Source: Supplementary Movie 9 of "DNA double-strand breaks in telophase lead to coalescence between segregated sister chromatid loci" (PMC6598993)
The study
The authors hold Saccharomyces cerevisiae cells in telophase with the temperature-sensitive cdc15-2 allele (37 °C), when sister chromatids are already segregated to mother and daughter, create DNA double-strand breaks, and examine how the cells, chromosomes and spindle respond. Most experiments use the drug phleomycin, which breaks DNA at random sites.

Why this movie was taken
It is one of three examples in which the break is instead made at a chosen site. Expression of the I-SceI endonuclease is induced (for 1 h in this experiment) in a strain with its recognition sequence beside YEL023C, about 44 kb from the chromosome V centromere. One or both sister copies may be cut. A nearby tetO array, bound by fluorescent TetR (TetR-YFP in the paper's main strains), marks each sister locus; unbound TetR also gives a diffuse nucleoplasmic signal. Wide-field imaging, single focal plane, 2 s per frame, about 2 min. The display colours are not explained; the pale cell outlines are probably bright field. No scale bar or clock is visible.

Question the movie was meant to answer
What are the position and appearance of the tagged sister loci over time after the cut is induced?

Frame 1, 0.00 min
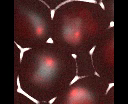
The system is the segregated genome of budding yeast held at telophase. Cdc15 is a kinase of the mitotic exit network. With cdc15-2 inactive at 37 °C, cells separate their chromosomes on an elongated spindle but cannot exit mitosis or divide, so each mother-daughter pair normally carries one copy of the chromosome V locus in each cell body. TetR bound to the tetO array marks that locus, and free TetR shows the surrounding nucleoplasm. I-SceI may have cut one or both copies nearby. Repair from the sister would require copies already pulled apart to meet again, so the movie asks where the loci sit and how they move.

At this moment, four nuclear regions among the packed cells each show one compact TetR focus, generally off-centre within a diffuse haze. The tagged loci are therefore still recognisable, though a TetR focus does not report whether the DNA beside it is cut. A second, unidentified signal overlaps these regions and is drawn out beside the focus of one cell; I would not assign it to a structure. Mother-daughter pairing is unclear, and a sister outside the single focal plane would be missed, so one focus per nuclear region shows neither separation nor coalescence of sisters.

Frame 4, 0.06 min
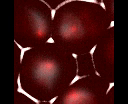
The tagged chromosome V loci are changing position, partly because the nuclei around them move and change shape. In the upper right-hand cell, the TetR focus and much of its nuclear haze shift together while the cell outlines barely move. The focus also ends nearer the middle of the haze, so the locus may have moved within the nucleus, or the nucleus may have rotated. The other three foci shift less and in a different direction, which argues against simple stage drift.

In the lower left-hand cell, the haze becomes rounder and the unidentified signal points a new way. Microtubule forces on the nucleus combined with chromatin jiggling probably explain these changes, but nothing here ties them to a cut. The whole image darkened at this step and focus may have changed, so dimmer foci need not mean lost TetR. Each nuclear region still has one focus, with no visible meeting of sisters. The preceding frames look identical, possibly repeats, so speed is uncertain.

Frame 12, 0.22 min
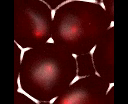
The tagged locus in the cell at the lower edge of the field makes the largest move so far. Its TetR focus goes from inside the nuclear haze to one end of it, while the haze becomes more elongated along that direction. The step is complete within the first few seconds, and the locus then stays close to its new place. A shift of nearly half the nuclear region's width is large for local chromatin jiggling, so the nucleus was probably pulled or turned, perhaps by microtubules. Still, the move falls between two sampled frames in one focal plane, so a second focus coming into view as the first left it cannot be excluded.

The other loci move much less while the cell outlines hold still, which rules out drift of the whole field. In the upper left cell, the focus stays at one end while the unidentified signal beside it narrows into a tapered tail. Each nuclear region still resolves one focus, so no sister reunion is visible, and the motion cannot be attributed to cutting.

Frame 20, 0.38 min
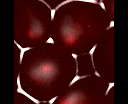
The tagged locus in the upper right-hand cell now travels farthest, crossing from one side of the nuclear haze to its edge nearest the cells below, over half the region's width. Its TetR focus is smeared along the way, then compact again on arrival. That favours one locus moving, with motion or defocus blurring it, although transient stretching of the array or a change of focal plane is possible. The locus lies only about 44 kb from its centromere, which kinetochore microtubules normally tether to the spindle pole, so a moving pole could carry it along.

In the upper left cell, the focus shifts sideways and dims while the tapered tail shortens; the lower left nucleus flattens. These differing changes against still cell outlines suggest separate nuclear movements, probably microtubule-driven.

No sister reunion is visible, nor any effect attributable to cutting. Motion comes in two steps separated by seemingly repeated frames, so the lower-edge locus's earlier "settling" is unreliable.

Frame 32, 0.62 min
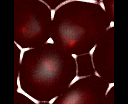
The tagged loci now behave differently in each nucleus, and the shifts build up over several frames instead of in one jump. In the lower left cell, the nuclear haze turns from lying flat to oblique and shifts toward the upper cells, so the nucleus is probably being turned or pushed, perhaps by microtubules. Its TetR focus stretches obliquely and fades. Because the upper right focus sharpens meanwhile, field-wide bleaching or defocus cannot be the whole cause; that locus has probably moved in depth or blurred by moving, though array stretching is possible. Fading is not evidence of cutting.

In the upper right cell, the locus stays at the edge it reached earlier while the haze broadens, as tethering near a spindle pole might produce. In the upper left, the locus shifts outward beside a rounder haze. Both foci now lie at the margin of the pale signal. That signal largely coincides with the diffuse TetR, most clearly in the lower left cell, so it is probably nuclear too, although its marker is unknown. No sister reunion is visible.

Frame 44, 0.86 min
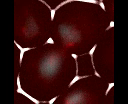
The tagged locus in the upper right cell is now drawn out on the side facing the lower left cell. Its compact TetR focus flattens into a short bar at the margin of the pale signal, and TetR haze rises in the gap toward the lower left nucleus, where there was little in the first half minute. This gap lies between two wedges of cell outline, the arrangement expected at a bud neck, so the cells are probably mother and daughter and the haze probably marks a nuclear bridge. In yeast's closed mitosis the nucleus stretches through the neck before it divides (PMC10298490). Out-of-focus TetR could add to the haze, but brighter foci earlier gave no such link.

In the lower left cell, the focus lengthens into a dim line inside the oblique pale oval and does not quite disappear. Simple defocus would spread it evenly, so the tagged chromatin was probably stretched, or moved along this line during the exposure, with bleaching adding to the dimming. Nothing shows it joining the other locus. The lower-edge nucleus shifts sideways with its focus still at one end, so locus and nucleus probably move together. Whether cutting increases this motion cannot be judged without an uncut comparison.

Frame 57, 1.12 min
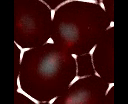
The two tagged loci of the probable mother-daughter pair now lie on the sides of their nuclear regions that face each other, and they briefly draw closer. In the lower left cell, the drawn-out TetR focus becomes compact again at about 1.00 min on the side nearest the upper right cell, then blurs. This return argues against loss of TetR or the array; recoil of stretched chromatin, movement in depth or motion blur could each produce it. The upper right locus becomes compact, then extends toward its partner beyond the pale signal, and ends rounder and dimmer.

The TetR haze between the two strengthens and stays confined to the passage between the outline wedges, as a nuclear bridge through the bud neck would. If the loci are sisters, this is a partial approach: their separation falls to about half its starting value near 1.05 min, then partly reopens, and the foci stay clearly apart.

In the upper left cell, locus and pale region shift together toward the cell's outer side, suggesting whole-nucleus movement, probably microtubule-driven. The lower-edge locus keeps its terminal position. No frame links these motions to cutting.

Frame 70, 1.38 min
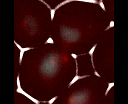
A tagged chromosome V copy passes from the upper right cell through the probable bud neck into the lower left cell. Its TetR focus dims beside the upper right nucleus as a thin line of signal extends across the passage. Around 1.20 min this line joins two weak foci, one on each side of the neck; by 1.30 min the upper one is gone and one compact focus shines on the lower left side. It then stays there, becoming broader.

A locus drawn out through the narrow nuclear bridge and recompacted beyond it explains this sequence best. Entry of the sister into the focal plane explains it poorly, because a third, weaker focus, the lower left cell's own copy, remains over the pale region throughout. The two copies are now in the same cell body, separated by somewhat over a third of their starting distance, but they do not merge. Microtubule pulling or recoil of stretched chromatin could drive the passage; neither is visible.

The arriving focus lies clear of both pale regions, so the pale signal marks only part of the nuclear space. In the upper left cell, pale region and dimming focus move back inward together. Without an uncut comparison, nothing shows that cutting caused either movement.

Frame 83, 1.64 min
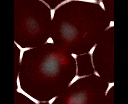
The two tagged chromosome V copies now lie side by side in the lower left cell. At 1.46 min the compact TetR focus that arrived near the neck is accompanied by a clear second focus over the adjacent pale region, about a third of the starting separation away. Both dissolve into one diffuse patch by 1.52 min, and by 1.60 min a single focus reappears near the neck, with an arc of TetR signal running back from it around the pale region. The sisters may have touched or overlapped in the patch, but loss of focus or fast motion would look the same, so coalescence is not resolved. No focus returns in the upper right cell, as expected if its copy has moved across.

The arc may be stretched tagged chromatin or free TetR in nucleoplasm around the pale mass. Because the pale signal earlier filled the same area as diffuse TetR, it is more likely a nuclear component than a vacuole.

A faint TetR trail still runs through the neck toward the upper right cell, consistent with a persisting bridge. The lower-edge locus blurs, then brightens again at the same end, supporting focal-depth fluctuation.

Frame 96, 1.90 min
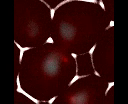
The tagged chromosome V copy that crossed is now held near the neck of the probable mother-daughter pair, on the lower left cell's side. Its TetR focus tightens from a blurred patch into a compact spot by about 1.7-1.8 min and barely shifts afterwards, a quiet spell after the earlier large moves. Its centromere could tether it to a spindle pole there, since centromeres normally stay within about a micrometre of the poles in late anaphase and telophase (PMC4086815), though no pole is visible here. Recovery of a sharp focus indicates that the array persisted through the earlier blurring.

A weak TetR patch over the adjacent pale region around 1.76-1.86 min is probably the resident sister copy, dim or out of focus. It stays separate from the sharp focus, so if the sisters met during the preceding blur, the contact did not last. The upper right cell still shows no focus, while faint haze continues through the neck toward it, so the transfer has not reversed and the bridge probably persists.

The upper left locus is no longer distinguishable, through defocus or bleaching, whereas the lower-edge locus keeps its terminal position. Nothing ties these differences to cutting.

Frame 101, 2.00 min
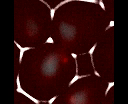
The tagged chromosome V locus beside the neck of the probable mother-daughter pair holds its place while the pale region next to it changes shape slightly. In the final step, that region becomes more oblong and draws back a little from the neck. The TetR focus stays put and becomes rounder, losing the short smear that joined it to the haze. The locus is therefore not rigidly coupled to the pale mass, as expected if it sits in a separate part of the nucleus close to the bridge. A centromere tether to a spindle pole could hold it, but a chance pause is equally possible: the frames before this step look repeated, so the quiet spell rests on few independent images.

Only faint TetR remains over the pale region, so the sister copy is barely distinguishable, and no merger is seen. The lower-edge focus dims but keeps its terminal position, probably through defocus or bleaching. The upper right cell still shows no focus, and the TetR haze toward it is faint. The movie thus ends with one copy transferred and parked beside the neck in its sister's cell body, with neither lasting coalescence nor a cut-dependent effect demonstrated.

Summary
Telophase-arrested cdc15-2 cells have separated their chromosomes but cannot exit mitosis, so repair between sister copies would require pulled-apart loci to meet again. TetR on the tetO array marks each chromosome V locus.

At 0.00 min, four cells each showed one compact focus in diffuse TetR. The loci then moved by different amounts and in different directions while cell outlines stayed nearly still, so stage drift cannot explain it; microtubule forces probably contributed. By 0.38 min the locus in the upper right cell had crossed to the nuclear side facing the lower left cell, its probable mother or daughter. From about 0.7 min TetR haze filled the passage between them, probably a nuclear bridge through the bud neck. Near 1.05 min the two loci came to about half their starting separation. At about 1.20 min the upper right locus was drawn into a line with a weak focus at each end, and by 1.30 min it was a compact focus on the lower left side. The resident copy remained visible meanwhile. The two lay side by side at 1.46 min and blurred together by 1.52 min; afterwards the arriving focus stayed near the neck to 2.00 min. The other two cells' foci faded, probably through bleaching or defocus.

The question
The movie answers this largely. The loci start as single compact foci, one per cell body (0.00 min), and alternate between compact, elongated and blurred. One copy passes through the probable neck as a thin line, briefly two foci (1.20 min), and recompacts in its sister's cell body (1.30 min). This fits the authors' description of the locus that crosses the neck. The sisters end about a third of their starting distance apart, and lasting coalescence is not seen. Brief contact around 1.52 min is possible but unresolved. Related work reports that such breaks in late mitosis bring sister loci together (PMC12604858), but with one plane and no uncut control, this movie cannot assign the transfer to the break.

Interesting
1. The locus changes from focus to line while crossing, then becomes a focus again. Tagged chromatin is probably stretched in a narrow nuclear bridge, or moves fast within an exposure. Confidence that a copy crosses is fairly high, because the resident copy is visible at the same time; confidence in stretching is moderate. Fast z-stacks with nuclear envelope and bud-neck markers would test both.

2. The bridge and the arriving locus carry TetR but little of the pale signal, although the pale signal coincides with diffuse TetR at the start. It is probably a nuclear component confined to the main lobes, perhaps bulk chromatin, so the tagged region would be leaving the main mass. Confidence is low until its marker is known. A faint round TetR-channel haze beside the upper right nucleus lacks the pale signal and is a better candidate for a vacuole. Histone and vacuole markers would settle this.

3. The transferred locus parks beside the neck after large, uneven moves, although the movie holds only about 26 distinct images, which makes timing unreliable. A spindle pole could hold it through the nearby centromere. Confidence is low. Tracking in 3D with a spindle-pole marker, with and without nocodazole, in cut and uncut cells, would separate microtubule pulling from break-induced mobility.

